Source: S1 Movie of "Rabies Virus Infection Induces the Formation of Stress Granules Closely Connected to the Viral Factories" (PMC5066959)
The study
The authors infect cultured cells with rabies virus and ask whether and how stress granules (membrane-less cytoplasmic assemblies of mRNA and protein) respond, how they relate to the viral factories (Negri bodies), and what roles the host proteins TIA-1 and PKR play.

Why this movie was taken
It is part of the live-cell imaging of infected cells. Human U373-MG cells were transfected with G3BP1-eGFP (shown in white; G3BP1 is a stress granule marker) and infected with a recombinant rabies virus, rCVSN2C-P-mCherry, whose P protein is fused to mCherry (red; P locates mainly to Negri bodies). Single merged panel between grey side borders, epifluorescence, 63X objective. One frame per min for about 7 h; the printed clock (h:min:s) gives time post-infection, from 14:23 to 21:29. Scale bar 15 µm. The authors analysed one cell in this movie.

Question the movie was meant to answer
How is the G3BP1 signal distributed in an infected cell over time, does that distribution change, and how does it relate in space to the viral P signal?

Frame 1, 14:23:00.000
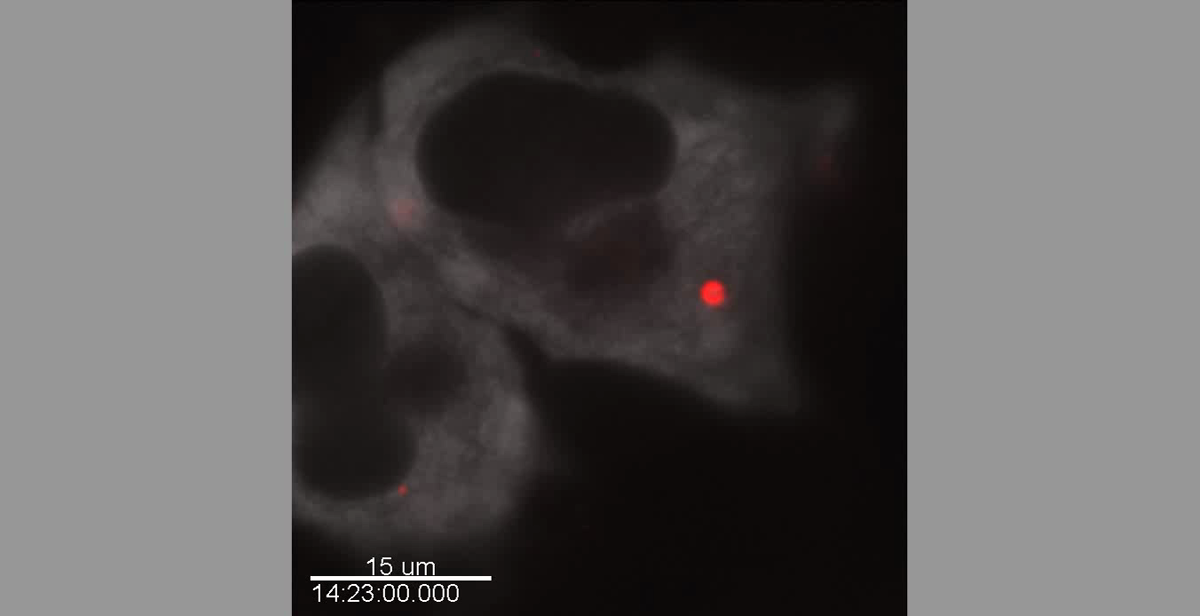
These human astrocytoma-derived cells carry two kinds of membrane-less assembly, and the experiment asks how they interact. Rabies virus concentrates its N, P and L proteins with viral RNA in Negri bodies, where it transcribes and replicates its genome; P-mCherry marks them. The host can respond with stress granules: when a sensor kinase such as PKR, which detects double-stranded or otherwise foreign RNA, phosphorylates eIF2α, translation initiation stalls, and mRNA released from polysomes condenses with G3BP1, TIA-1 and other proteins. In unstressed cells G3BP1 stays dispersed in the cytosol, so a shift of G3BP1-eGFP into bright foci would report granule assembly.

At 14 h 23 min, infection is established but no stress granules are visible. The larger cell holds one compact, round P-rich body about 2 µm across, well away from the nucleus and probably a Negri body; its smooth outline fits the liquid-like behaviour described for these factories (PMC5498545). A second, smaller and blurred P focus lies on the far side of the nucleus, near the border with the neighbouring cell. G3BP1 fills the cytoplasm diffusely, is largely excluded from the nucleus, and shows no enrichment around the main viral body. The neighbouring cell has only a small P focus and equally diffuse G3BP1. A sizeable factory can therefore exist without visible G3BP1 condensation, perhaps because its RNA is shielded or sensing remains below threshold.

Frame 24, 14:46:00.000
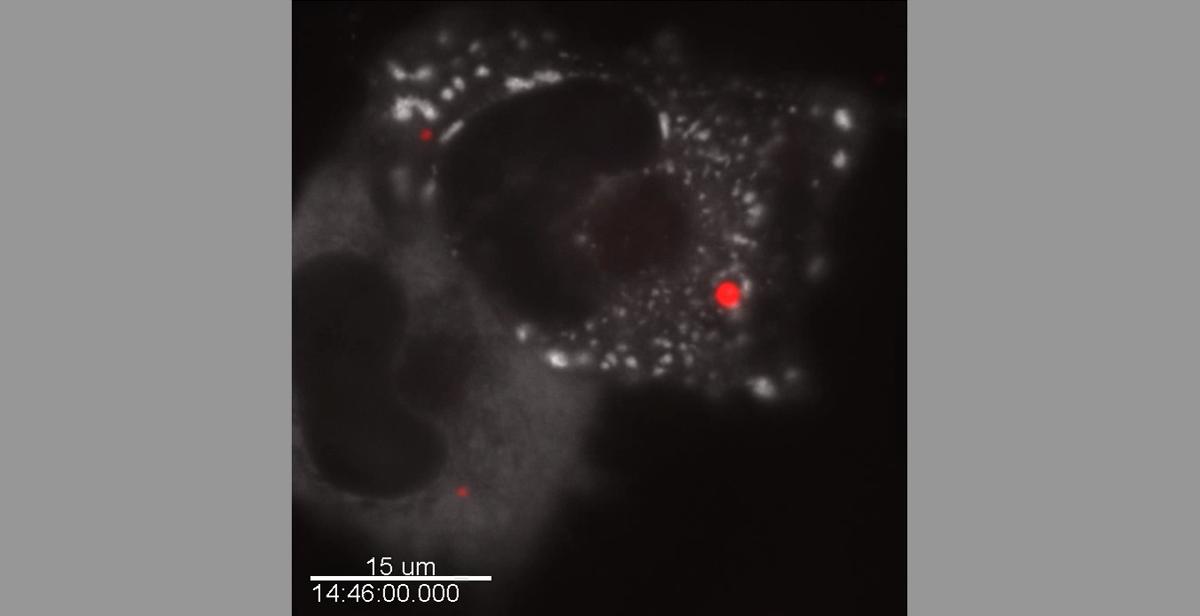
The larger infected cell abruptly assembles stress granules. Its G3BP1 is still diffuse at 14:38, the first faint specks show at 14:41, and by 14:42 many fine foci fill the cytoplasm. By 14:46 the foci are brighter and more numerous, with roughly 90 resolved, while the cytosol between them darkens. The existing G3BP1 pool is therefore condensing into many sites at once, and nucleation still outweighs fusion. Such a switch fits phosphorylated eIF2α, probably through PKR, releasing enough untranslated mRNA for G3BP1 to cross its condensation threshold; extra G3BP1 from transfection may lower that threshold.

The neighbour, with only a small P focus, stays diffuse. This points to a trigger within the cell rather than general imaging stress, though sensitivity could differ between cells.

Granules arise cell-wide rather than spreading from the main Negri body. Some lie against it, but the viral body remains round and P-rich, with no obvious mixing. The cell's second, smaller P focus is now sharp, with granules forming around it.

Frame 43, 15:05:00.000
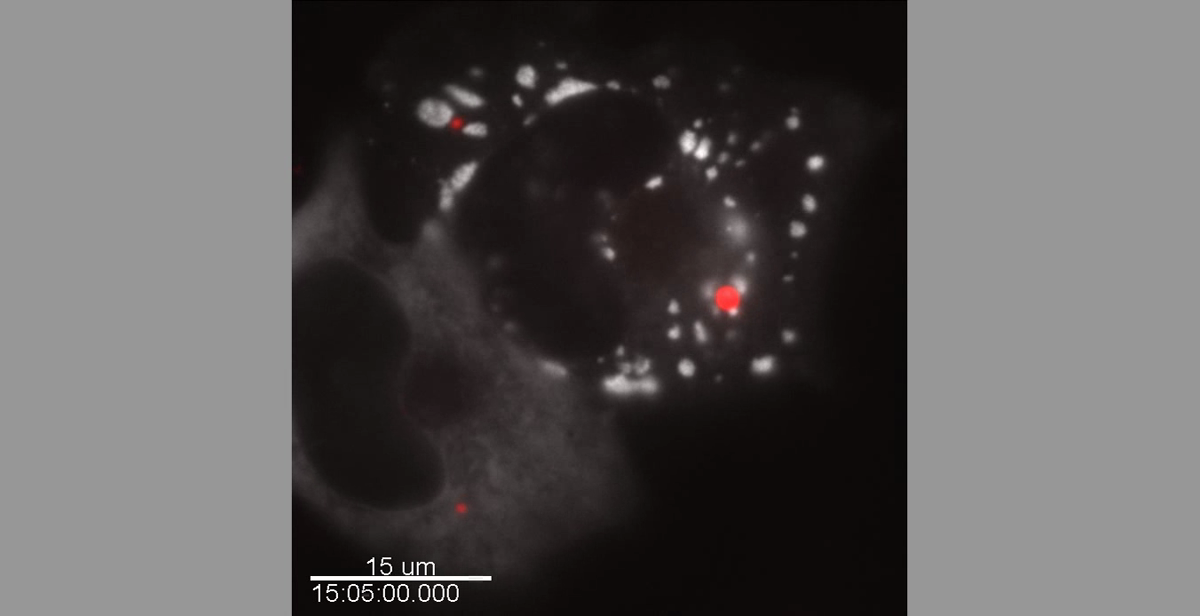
The stress granules are now maturing by coarsening: resolved granules fall from about 90 at 14:46 to about 55 at 15:05, while their total area levels off by about 14:54. Condensation of the available G3BP1 is therefore nearly complete, and the same material is being redistributed into larger bodies, the longest lobed clusters reaching about 4–5 µm. Neighbouring granules draw together into such clusters, so fusion probably dominates, though small granules may also dissolve and feed larger ones. The granules persist, which suggests that translation initiation remains blocked. Many stay irregular or patchy inside, consistent with slow relaxation, or with squeezing in the thin cytoplasm beside the nucleus.

Granules increasingly abut viral bodies. The small P focus becomes wedged between large granules, and several cluster against the main Negri body. From about 14:52 a faint G3BP1 dot also appears within the main body's outline, either inside it or above or below it. The two proteins otherwise keep to distinct compartments. Contact could reflect weak surface affinity, perhaps through shared RNA, or crowding. The Negri body stays round and similar in size.

The neighbour remains diffuse, so its response is still below threshold.

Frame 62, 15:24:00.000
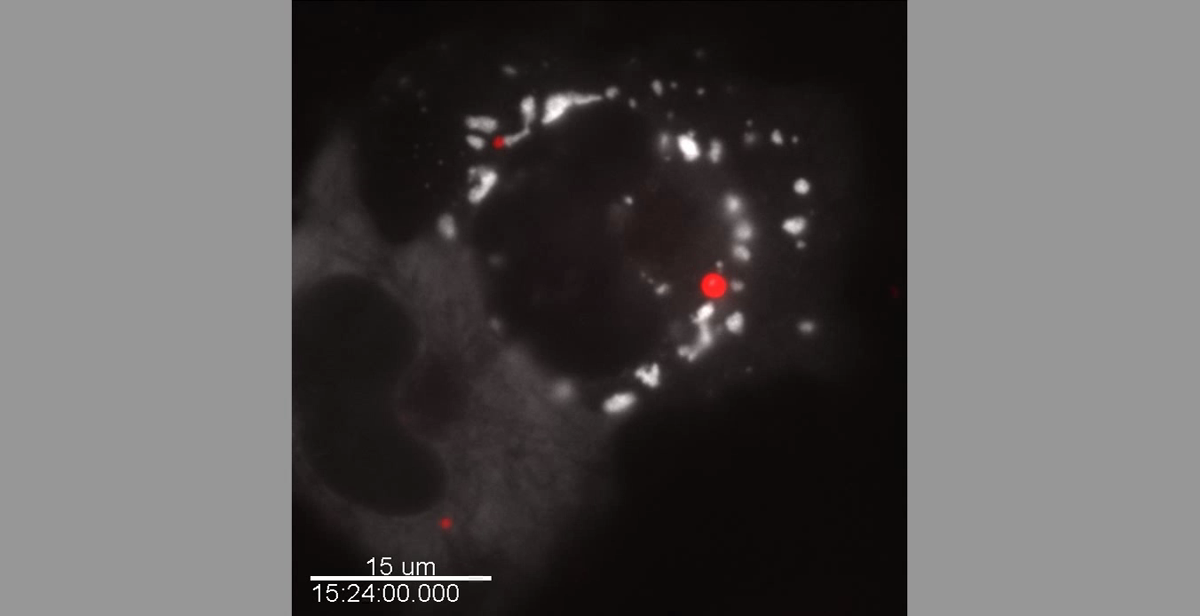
The stress granules persist but are now drawing in around the nucleus and changing shape. By 15:24 the outer cytoplasm holds fewer of them, while others line up along the nuclear edge and around a rounded juxtanuclear zone in the nuclear notch, possibly the centrosome and Golgi region. The small P focus moves about 4 µm inward alongside its neighbouring granules, which suggests that shared cytoplasmic flow, retraction or microtubule-based transport carries both kinds of assembly.

Fusion no longer dominates alone. The large granule beside the small P focus separates into pieces around 15:15–15:18, and a thin granule reaches that focus by 15:24. Others form elongated chains, so these bodies are deformable and are probably pulled or squeezed while remodelling.

A bright granule sits against the main Negri body around 15:15–15:18, but by 15:24 the closest granules below it are nearly separate, so outer contact is dynamic. The G3BP1 dot within the viral body's outline is now distinct, most clearly from 15:12 to 15:24, and keeps its own compact shape instead of spreading. It could be a tiny granule enclosed by the Negri body, as reported in other infected U373-MG cells, where the two liquids do not mix (PMC5498545), or one lying above or below it. The viral body remains round and little changed in size. The neighbour's G3BP1 is still diffuse.

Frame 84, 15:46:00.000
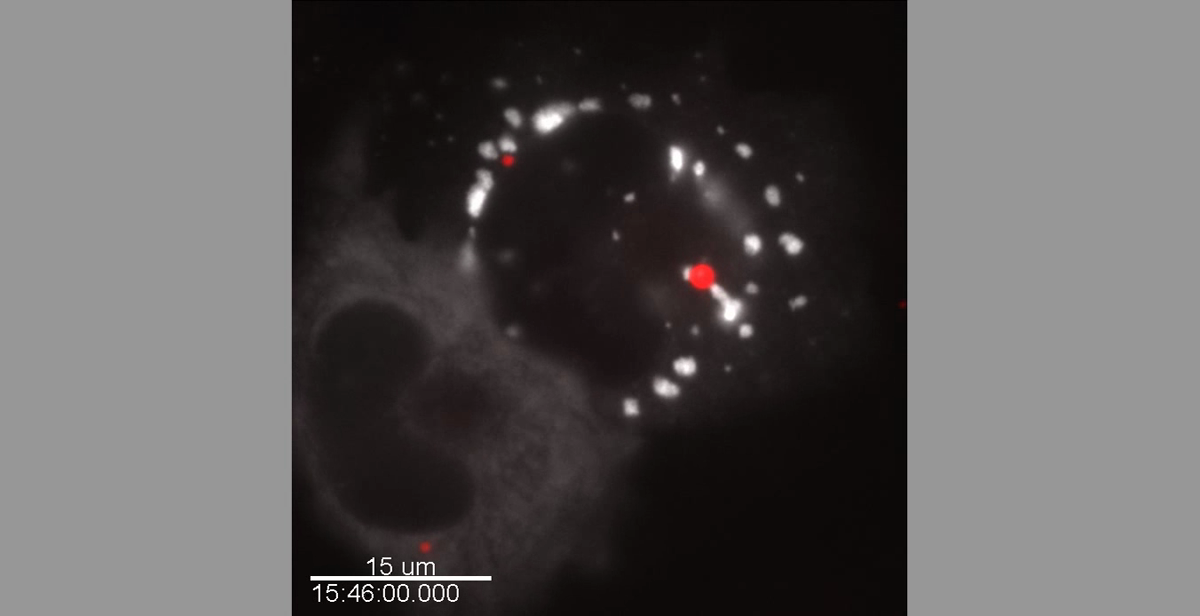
Stress granules now make a longer-lasting contact with the main Negri body. One granule docks by 15:28 and stays attached through 15:46, while its position shifts around the viral surface and the viral body moves about 1 µm inward. By 15:46 it is drawn into a narrow bridge between the Negri body and a larger granule, as if both ends hold while the two bodies are pulled apart. A second small granule approaches from the opposite side and touches by about 15:42. This favours real surface adhesion over crowding alone, perhaps through RNA or proteins shared at the interface. The small G3BP1 dot stays within the Negri body's outline and travels with it throughout, which favours an enclosed or firmly attached granule over a chance overlap. It does not visibly spread, so P and G3BP1 still seem not to mix, and the Negri body stays round and about 2 µm wide.

Elsewhere, chains break up and elongated granules become more compact, including those near the small P focus, consistent with relaxation by surface tension once pulling eases. Some granules blur out of focus, so their number is uncertain. Granules persist an hour after assembly, suggesting continued translational arrest; the neighbour remains diffuse.

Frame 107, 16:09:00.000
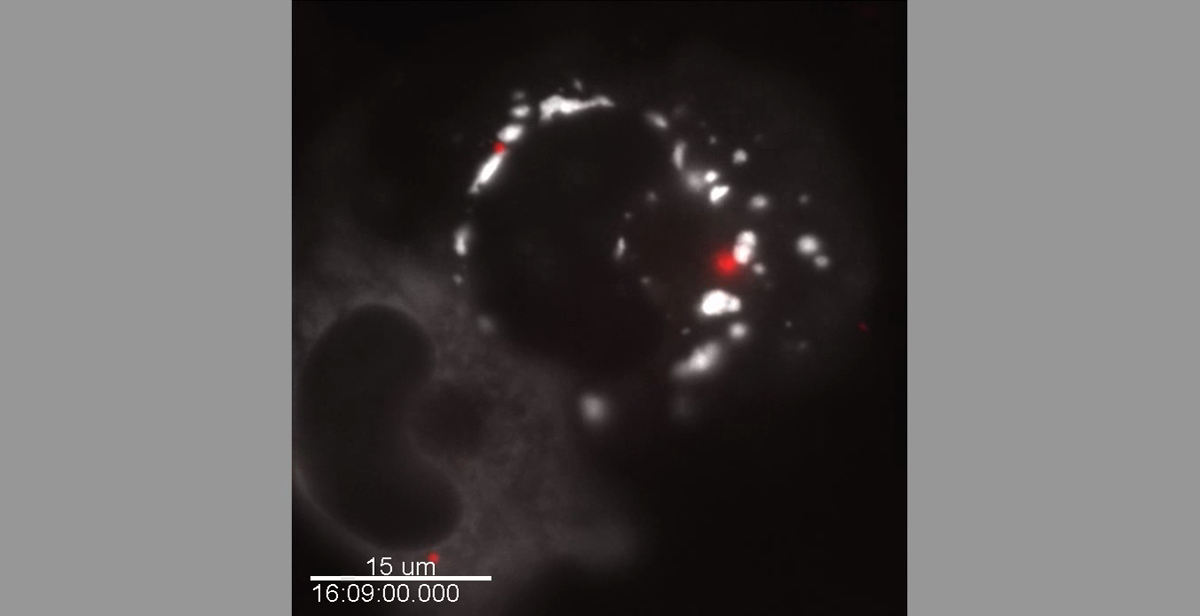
Contact between stress granules and the main Negri body proves reversible. The bridge seen at 15:46 is gone by 15:50, leaving the large granule free while the small granule stays on the opposite side for several more minutes. The large granule closes in again by 16:01 and presses against the viral body at 16:05. By 16:09 a gap of just over 1 µm separates them, and a different granule pair lies alongside. This weakens the earlier case for strong adhesion: weak, renewable surface binding or simple crowding would both fit. The G3BP1 dot within the viral body's outline stays distinct until about 15:56 and fades by about 16:02, having left, dissolved or moved out of focus. P and G3BP1 otherwise stay in separate bodies; the viral body's hazy edge at 16:09 is probably defocus, not dissolution.

Granules still fuse, as two below the Negri body become one elongated body between 15:57 and 16:01. Along the nucleus, others flatten into spindles, with the small P focus caught between two, suggesting squeezing in thinning perinuclear cytoplasm. Granules also outline the juxtanuclear zone, perhaps excluded by centrosomal or Golgi structures. The neighbour's G3BP1 remains diffuse.

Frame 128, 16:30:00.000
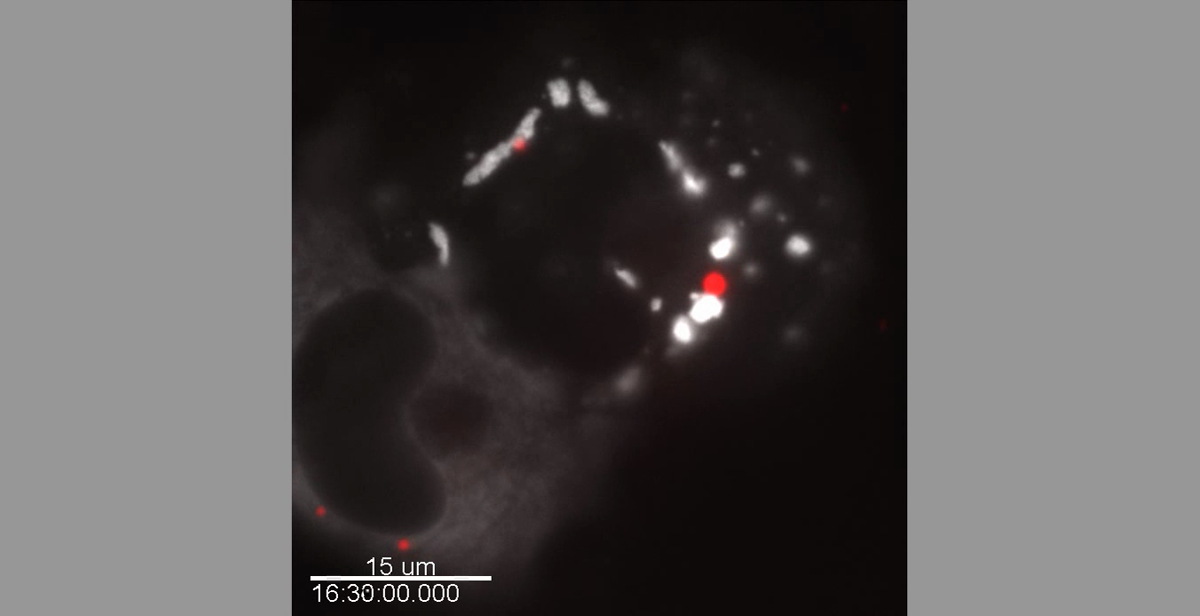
The main Negri body now sits between stress granules on opposite sides, close to or touching them from 16:13 to 16:27. By 16:30 a gap separates it from one granule, while the other side stays in contact. This repeated association makes chance collision less likely, but weak surface affinity and confinement beside the juxtanuclear zone both still fit. The body's sharp round edge by 16:13 confirms that its earlier haze was defocus, and P and G3BP1 remain unmixed.

Below it, granules join through an arch at 16:23–16:27 and become compact by 16:30, consistent with slow, liquid-like fusion. Along the nucleus, granules instead broaden into dimmer, patchy plates: one cap splits, while the pair beside the small P focus joins into a body about 8 µm long, leaving P at its side. Straighter, more angular alignment suggests that mechanical stretching or flattening outweighs surface tension here; dimming need not mean disassembly.

The neighbour shows a second small P focus, newly formed or newly in focus, but its G3BP1 stays diffuse.

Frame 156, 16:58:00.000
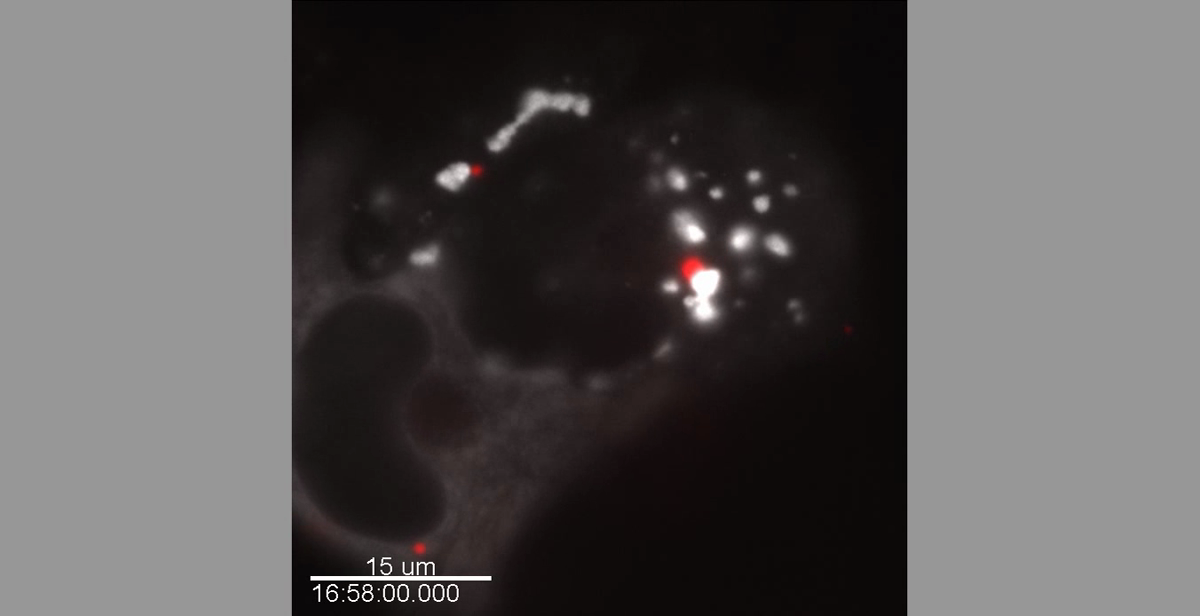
The main Negri body now keeps one side against the same stress granule mass in every view from 16:30 to 16:58, its most sustained contact so far, while the granule on its other side comes away by about 16:39. The mass itself remodels: two granules fuse into a rod by 16:35, which bends and rounds into a compact body with a smaller lobe by 16:49. Contact survives this reshaping, which restores some support for surface affinity, though confinement could still hold them together. By 16:58 the granule partly covers the viral body in projection, so its less complete outline need not mean mixing or shrinkage.

Along the nucleus, the long body beside the small P focus splits by 16:35, so that fusion was incomplete or reversible. The focus is free at 16:39–16:44, then docks on the lower fragment by 16:49 and stays there. The upper fragment joins the neighbouring granules by 16:53, and a thin neck forms by 16:58, suggesting renewed pulling.

The neighbour's G3BP1 stays diffuse; one of its P foci fades from view, by defocus or by nearing the edge of the field. Below the larger cell, a dim patch with diffuse P signal but hardly any G3BP1-eGFP now extends into view, probably a third cell that is infected but not transfected, so its granules cannot be judged.

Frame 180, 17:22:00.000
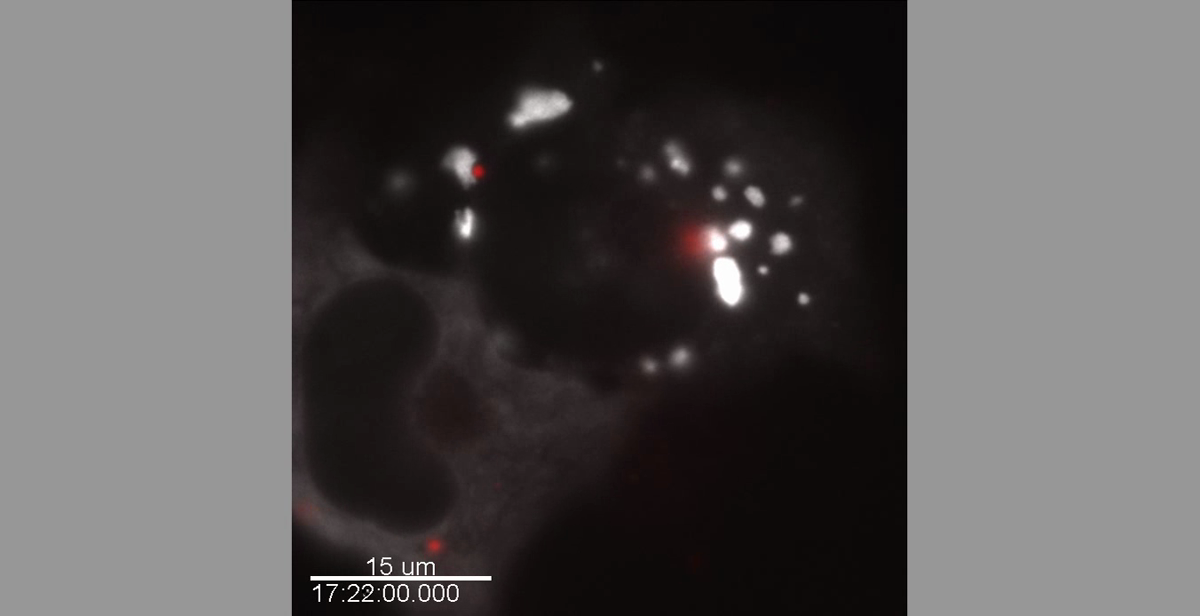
The main Negri body exchanges stress granule partners. The upper granule closes in by 17:06 and touches at 17:10, so the viral body briefly sits between two granules. It then leaves the lower mass it had touched since 16:30 and moves about 2 µm alongside the upper granule. Even its longest contact is therefore reversible. Its spreading haze from 17:14 is probably movement out of focus, so true contact and P distribution cannot be judged there at 17:22.

The released lower mass rounds from a lobed cluster into one smooth, elongated body by 17:18, apparently taking in a small satellite: slow, liquid-like fusion.

Along the nucleus, the stretched neck snaps by 17:02. Its fragment touches the shortening cap again by 17:14–17:18 and merges by 17:22, as if tension had eased. The small P focus stays docked while its granule bends and reshapes, which favours weak surface affinity, though shared confinement remains possible.

The neighbour's G3BP1 remains diffuse, and its second P focus faintly reappears, supporting defocus.

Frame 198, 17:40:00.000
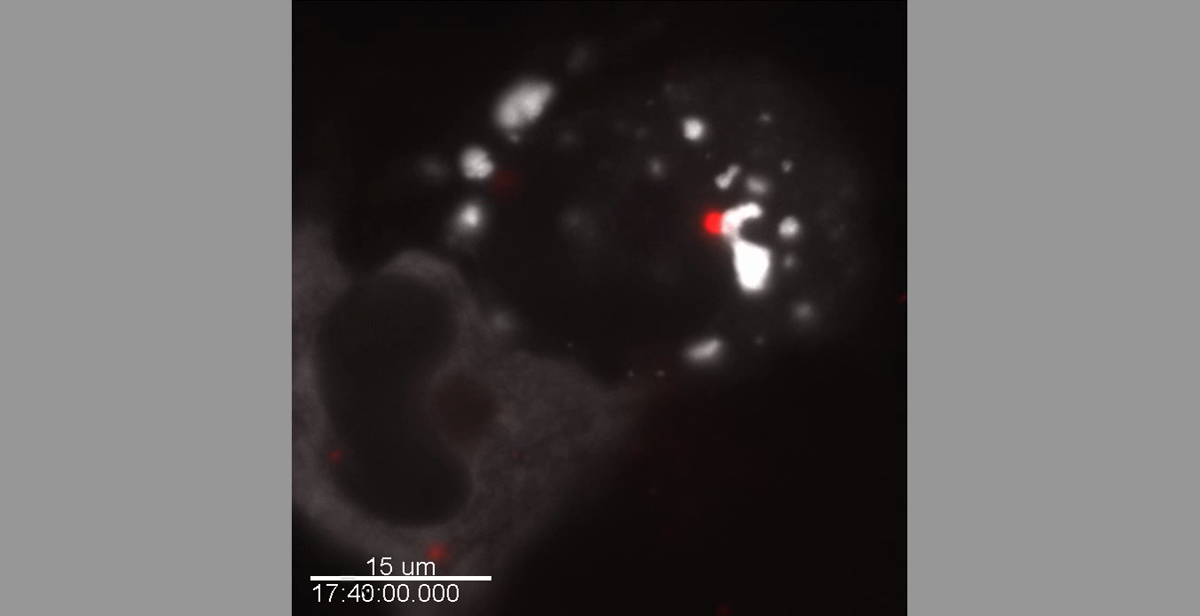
The main Negri body stays docked on the same stress granule while that granule fuses, stretches and fuses again. The granule joins the compact mass below it by 17:25, thins to a narrow neck by 17:34–17:37, then links with the granule above into an arch by 17:40. Contact that survives this much remodelling favours surface affinity, although confinement beside the nucleus could contribute. The viral body is sharp, round and still about 2 µm wide at 17:40, so its earlier haze was defocus, and P and G3BP1 remain in distinct compartments.

The small P focus does the opposite: it slips along its granule by 17:34, then separates by about 2 µm as it blurs. Its granule meanwhile becomes rounder, and a pair at the lower nuclear edge merges by about 17:31, so liquid-like relaxation continues while pulling probably stretches other granules.

The neighbour's G3BP1 stays diffuse. One of its P foci appears to move several micrometres alongside the nucleus, possibly by transport, without triggering granules.

